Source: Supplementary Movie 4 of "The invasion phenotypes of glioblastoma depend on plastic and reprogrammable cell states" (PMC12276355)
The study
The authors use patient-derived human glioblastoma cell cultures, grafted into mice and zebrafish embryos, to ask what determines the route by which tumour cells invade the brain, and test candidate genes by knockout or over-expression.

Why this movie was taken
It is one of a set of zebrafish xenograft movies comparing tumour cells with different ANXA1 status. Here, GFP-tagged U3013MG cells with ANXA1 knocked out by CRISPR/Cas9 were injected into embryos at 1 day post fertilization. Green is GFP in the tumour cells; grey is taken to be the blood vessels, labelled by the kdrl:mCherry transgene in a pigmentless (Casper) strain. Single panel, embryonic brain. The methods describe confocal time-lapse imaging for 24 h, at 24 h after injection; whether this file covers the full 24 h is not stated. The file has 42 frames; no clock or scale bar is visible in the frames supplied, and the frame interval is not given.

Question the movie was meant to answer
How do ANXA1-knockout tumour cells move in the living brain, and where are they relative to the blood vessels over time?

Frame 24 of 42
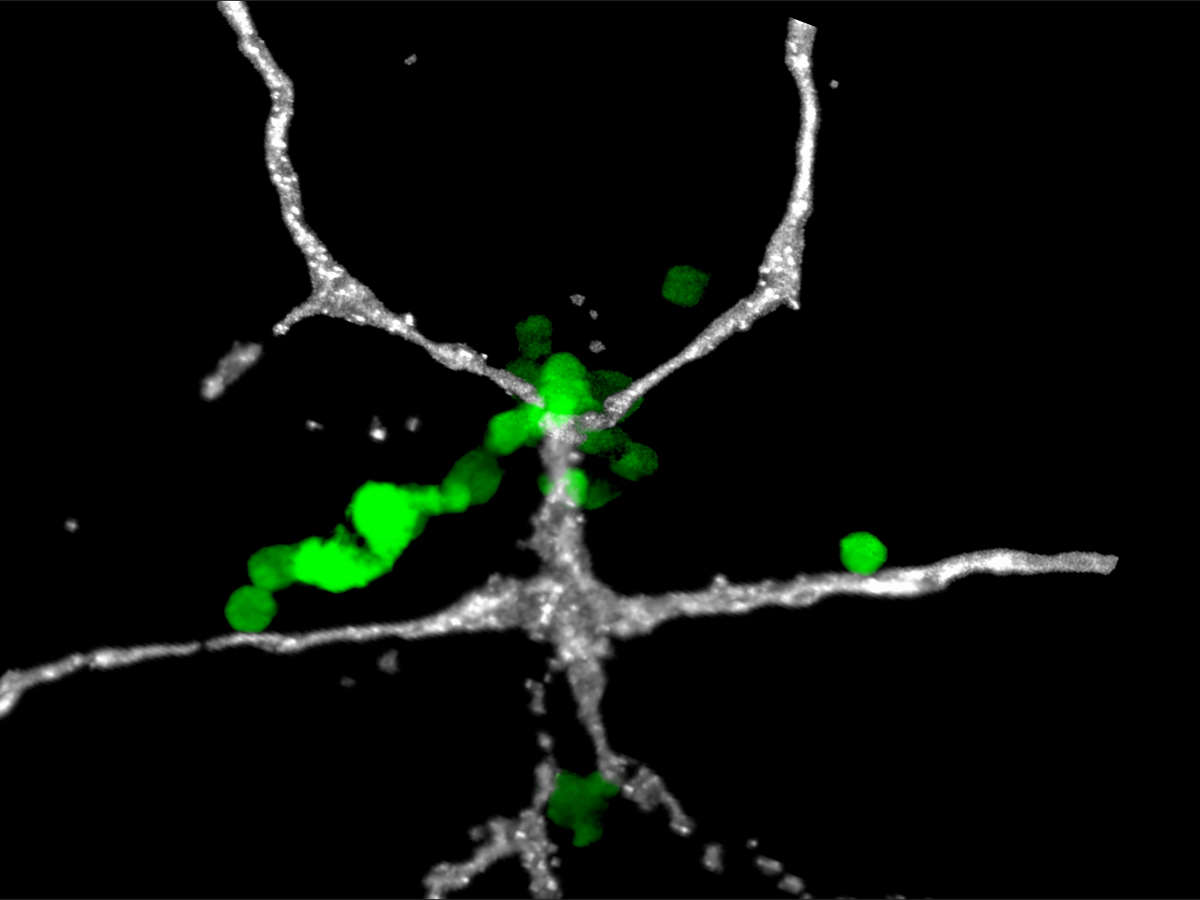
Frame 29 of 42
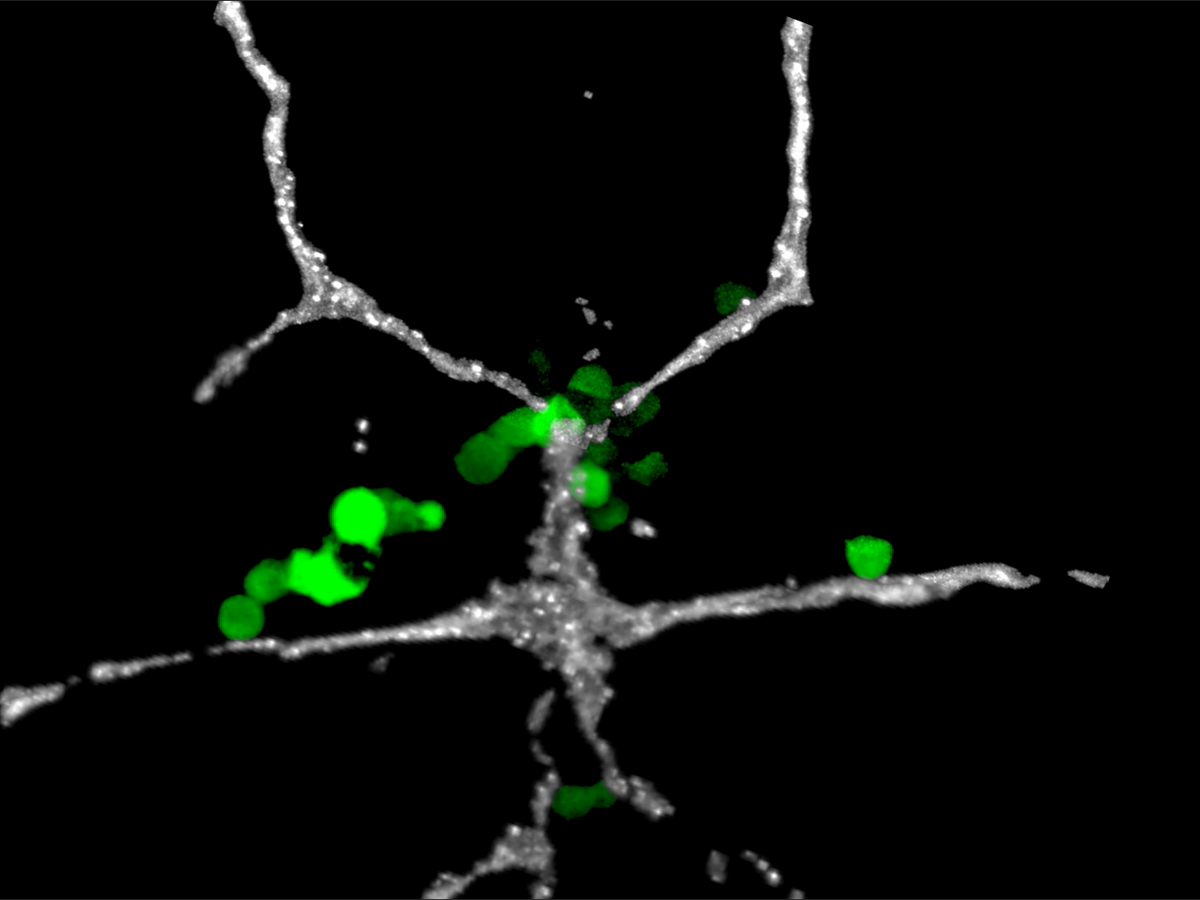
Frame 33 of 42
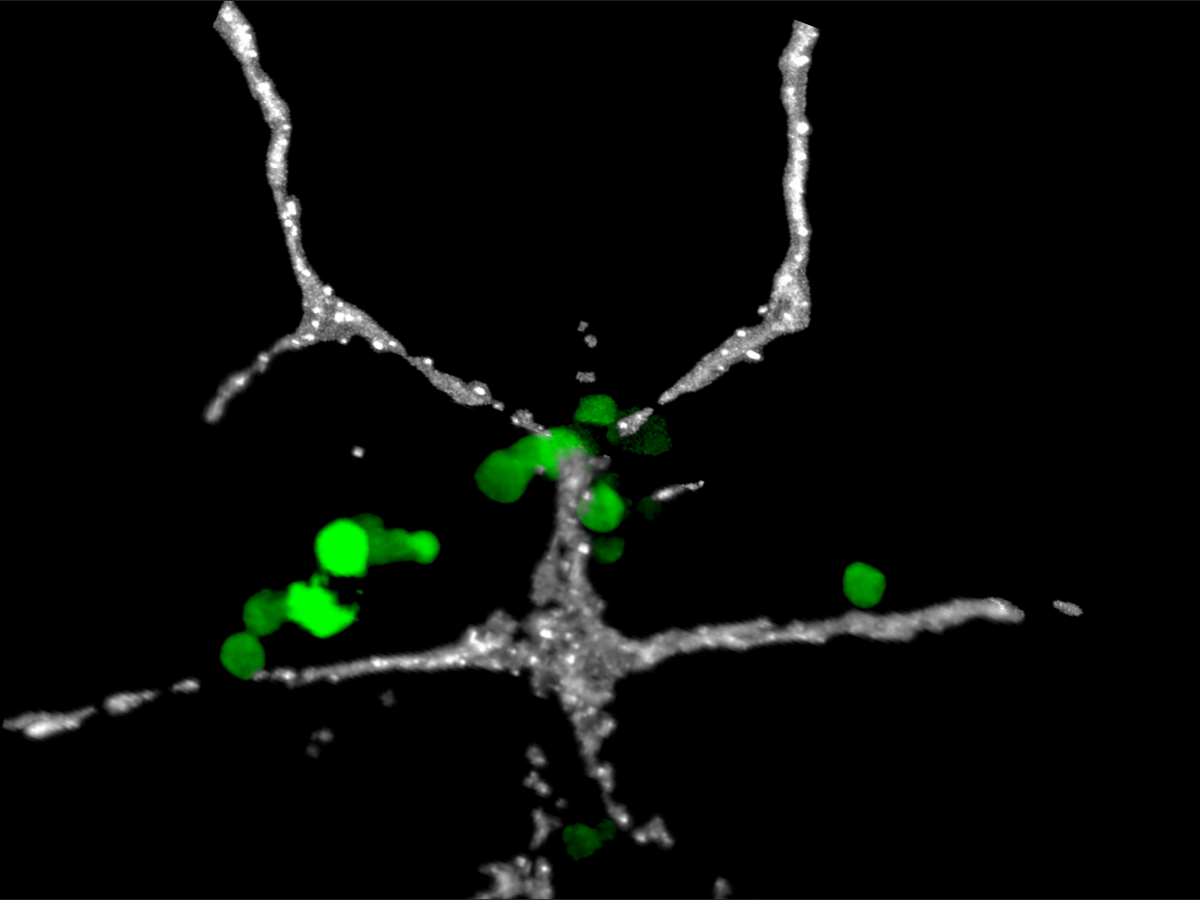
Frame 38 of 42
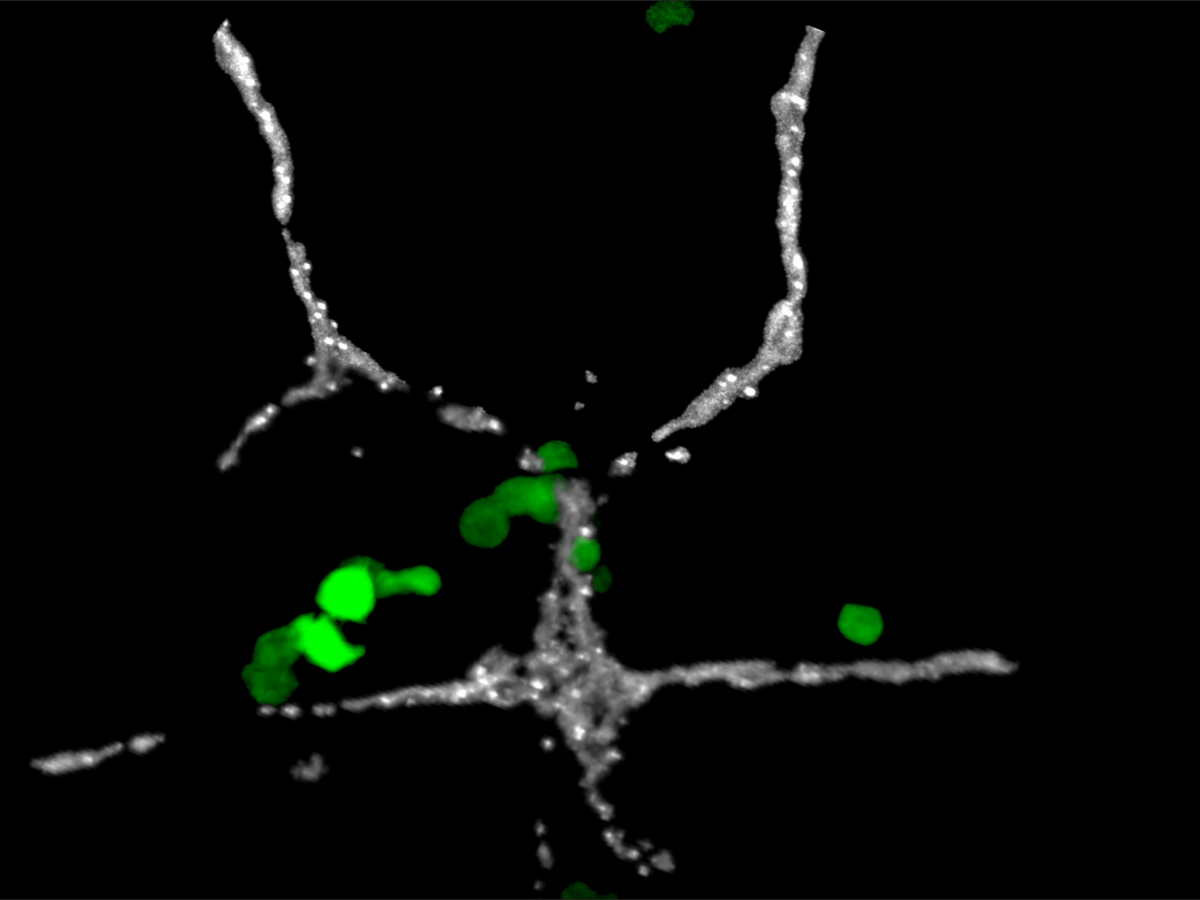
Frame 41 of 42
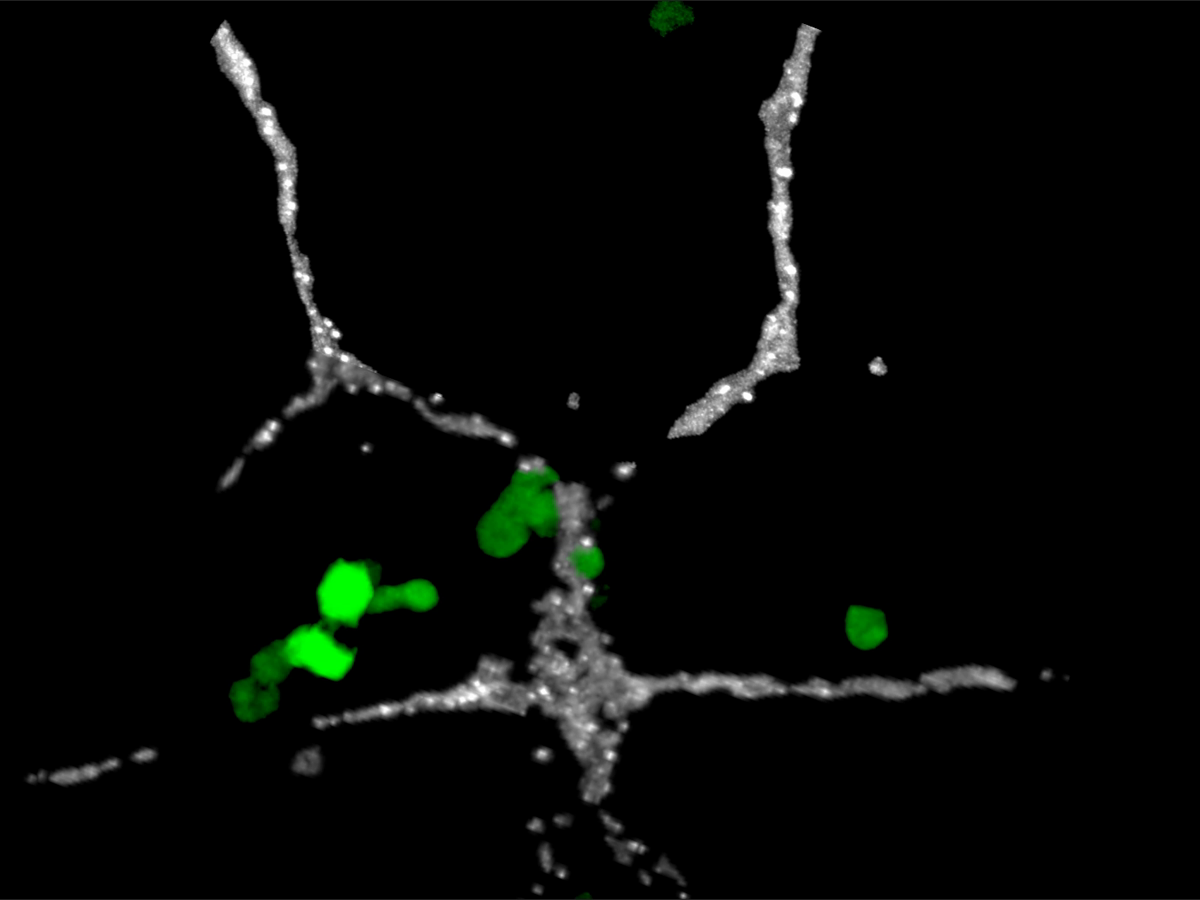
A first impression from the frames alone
Small, bright, often elongated bodies in the vessel channel appear outside the vessels and change place almost every frame, like patrolling host cells. Seen: from about frame 28, compact bright objects in the vessel channel lie outside any vessel. They are beside the trunk at 28-29, near the free branch at 30, spindle-shaped beside the trunk at 33, far lateral at 34-35, back toward the midline at 36, elongated near the branch at 37, next to the junction tumour cells at 38, and lateral again at 39 and 41. These jumps greatly exceed the vessel drift and any tumour-cell movement. Smaller spots appear near the lone cell around 17-22. Inference: one or more fast host cells, such as macrophages, microglia or other leukocytes, may be surveying the graft while carrying endothelial-lineage mCherry, engulfed mCherry or autofluorescence. Identity between frames cannot be shown, so several objects, or skin-surface debris collapsed into the projection, remain possible. The notes do not cover this, and immune contact could affect where tumour cells stay or die.

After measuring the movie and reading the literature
Fast roaming bodies hidden in vessel channel
Small, very bright, shape-changing objects in the blood-vessel channel turn up outside the vessels and change place nearly every frame, and in one of four fish films one such object could be followed across a tumour-cell cluster as a wandering immune cell might move, although nothing in the films marks what it is.

What cannot be known comes first. No film carries an immune marker, depth information or an autofluorescence control, and the one path test possible on this movie went against a single travelling object: successive positions are no closer than shuffled ones (p = 0.22). Identity is therefore inferred, not shown.

The observation itself stands. The grey channel should show vessels, yet on the lone tumour cell's side 14 of 15 frames from 27 to 41 contain a compact, very bright body off the vessels, variously round, two-lobed or spindle-shaped with a tail. Its place shifts by a median of 191 pixels, over four tumour-cell diameters, while vessels drift slightly. The earlier spots near the lone cell, frames 10-21, hardly move and should not be pooled with it. One body or several, at brain or skin depth, remains open.

The sister movies help. In Movie 2 (control U3013MG), one granular body of nearly constant area could be followed for 16 frames. In projection it lies against a tumour cluster in 9 of 16 frames, changing sides, and then leaves; its mean step is 69 pixels against 173 shuffled. I seeded those positions by eye, and the last links are longer, so the test is favourable to a track. Movies 3 and 5 show mobile bodies by eye, unmeasured. Bodies thus appear in 4 of 4 zebrafish films but were tracked in 1; they are not confined to the ANXA1 knockout, and no rate comparison was possible.

The best reading is a motile host leukocyte with bright content: about 90% that the Movie 2 body is a motile cell, about 70% for the bodies here. Macrophage or microglial identity is a further guess. Surface debris stays at about 20% here, since positions are unordered and some bodies in other films lie at the head outline. The visited cluster showed no lasting loss of GFP area, so no effect on tumour cells is claimed. Microglia can engulf dying kdrl-labelled endothelium, but whether that explains the red signal is untested.

The paper, its supplement and review file do not mention such cells in zebrafish. A bright patch at a tumour cell in Supplementary Fig. 12F, scramble 0 h, is probably the Movie 2 body (inference). Whether it affects overlap measurements is untested.

Macrophage contact with patient-derived glioblastoma in zebrafish is already documented with a reporter in PMC10630887, and microglial contact in PMC5124743. What remains is an incidental sighting and a caution for vessel-overlap analysis.

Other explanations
1. Skin-surface or medium debris collapsed into the projection, possibly several objects: about 20% for the main-movie bodies. For: unordered positions (p = 0.22), and bodies at or outside the brain outline in Movies 2 and 5. Against: shape change, a body in 14 of 15 frames, and the followed body in Movie 2. Depth test not possible.
2. Noise, compression or splicing: under 3%. Objects are tens to hundreds of pixels with saturated cores; no repeated frames except the held last one.
3. Single endothelial cells or vessel fragments: about 4% for the mobile bodies; likelier for the near-stationary puncta of frames 10-25.
4. Autofluorescent pigment cells or fluorescent granular perithelial cells: about 4%. PMC5423774 says FGPs by a wound did not appear to migrate while neutrophils did. Unsaturated body pixels show no green excess (mean 0), weak evidence because the channel merge limits this test.
5. Cells carried in a lumen: under 3%; bodies lie off drawn vessels, but vessels fade in this movie.

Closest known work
Nearest: PMC10630887 (opened by search terms): patient-derived GFP glioblastoma cells in casper kdrl:lynEYFP; mpeg1:mCherry embryos, live-imaged from 1 dpi, with macrophage-to-tumour distances and phagocytosis of a tumour cell. Same graft type, age and behaviour class; it differs in having a real macrophage reporter. What is left as new here is only that such bodies are visible in the vessel channel without a reporter.
PMC5124743 (opened): microglia make contacts lasting minutes to hours with U251/U87 cells in zebrafish without engulfing them; the Movie 2 visit resembles this.
PMC6031709 (opened): microglia engulf apoptotic kdrl:EGFP endothelial cells in the larval brain; a possible route for reporter uptake, not tested here.
PMC5423774 (opened): endothelium-derived autofluorescent perithelial cells.
PMC4992281 (opened): phagocytes in kdrl:mCherry embryos were stained separately; passages read do not report moving mCherry bodies.

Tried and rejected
Single-track linking in the main movie: not supported, p = 0.22. Automatic counting of transient bodies in four movies: frames with at least one hit were 32/56 (Movie 2), 53/70 (Movie 3), 37/50 (Movie 5) and 27/37 (main), but vessel drift and fading trigger it (up to 16 hits per frame in the main movie) and it scored 0 in several main-movie frames where a body is plain (for example 36 is 1 but the detector fell silent around 22-26 and its hits late are mostly drift), so it is not usable as a rate or a comparison. Tumour-cell loss after the Movie 2 visit: GFP area stayed about 9.5-12 thousand px, no lasting fall. Depth order from rendering overlap: inconclusive.

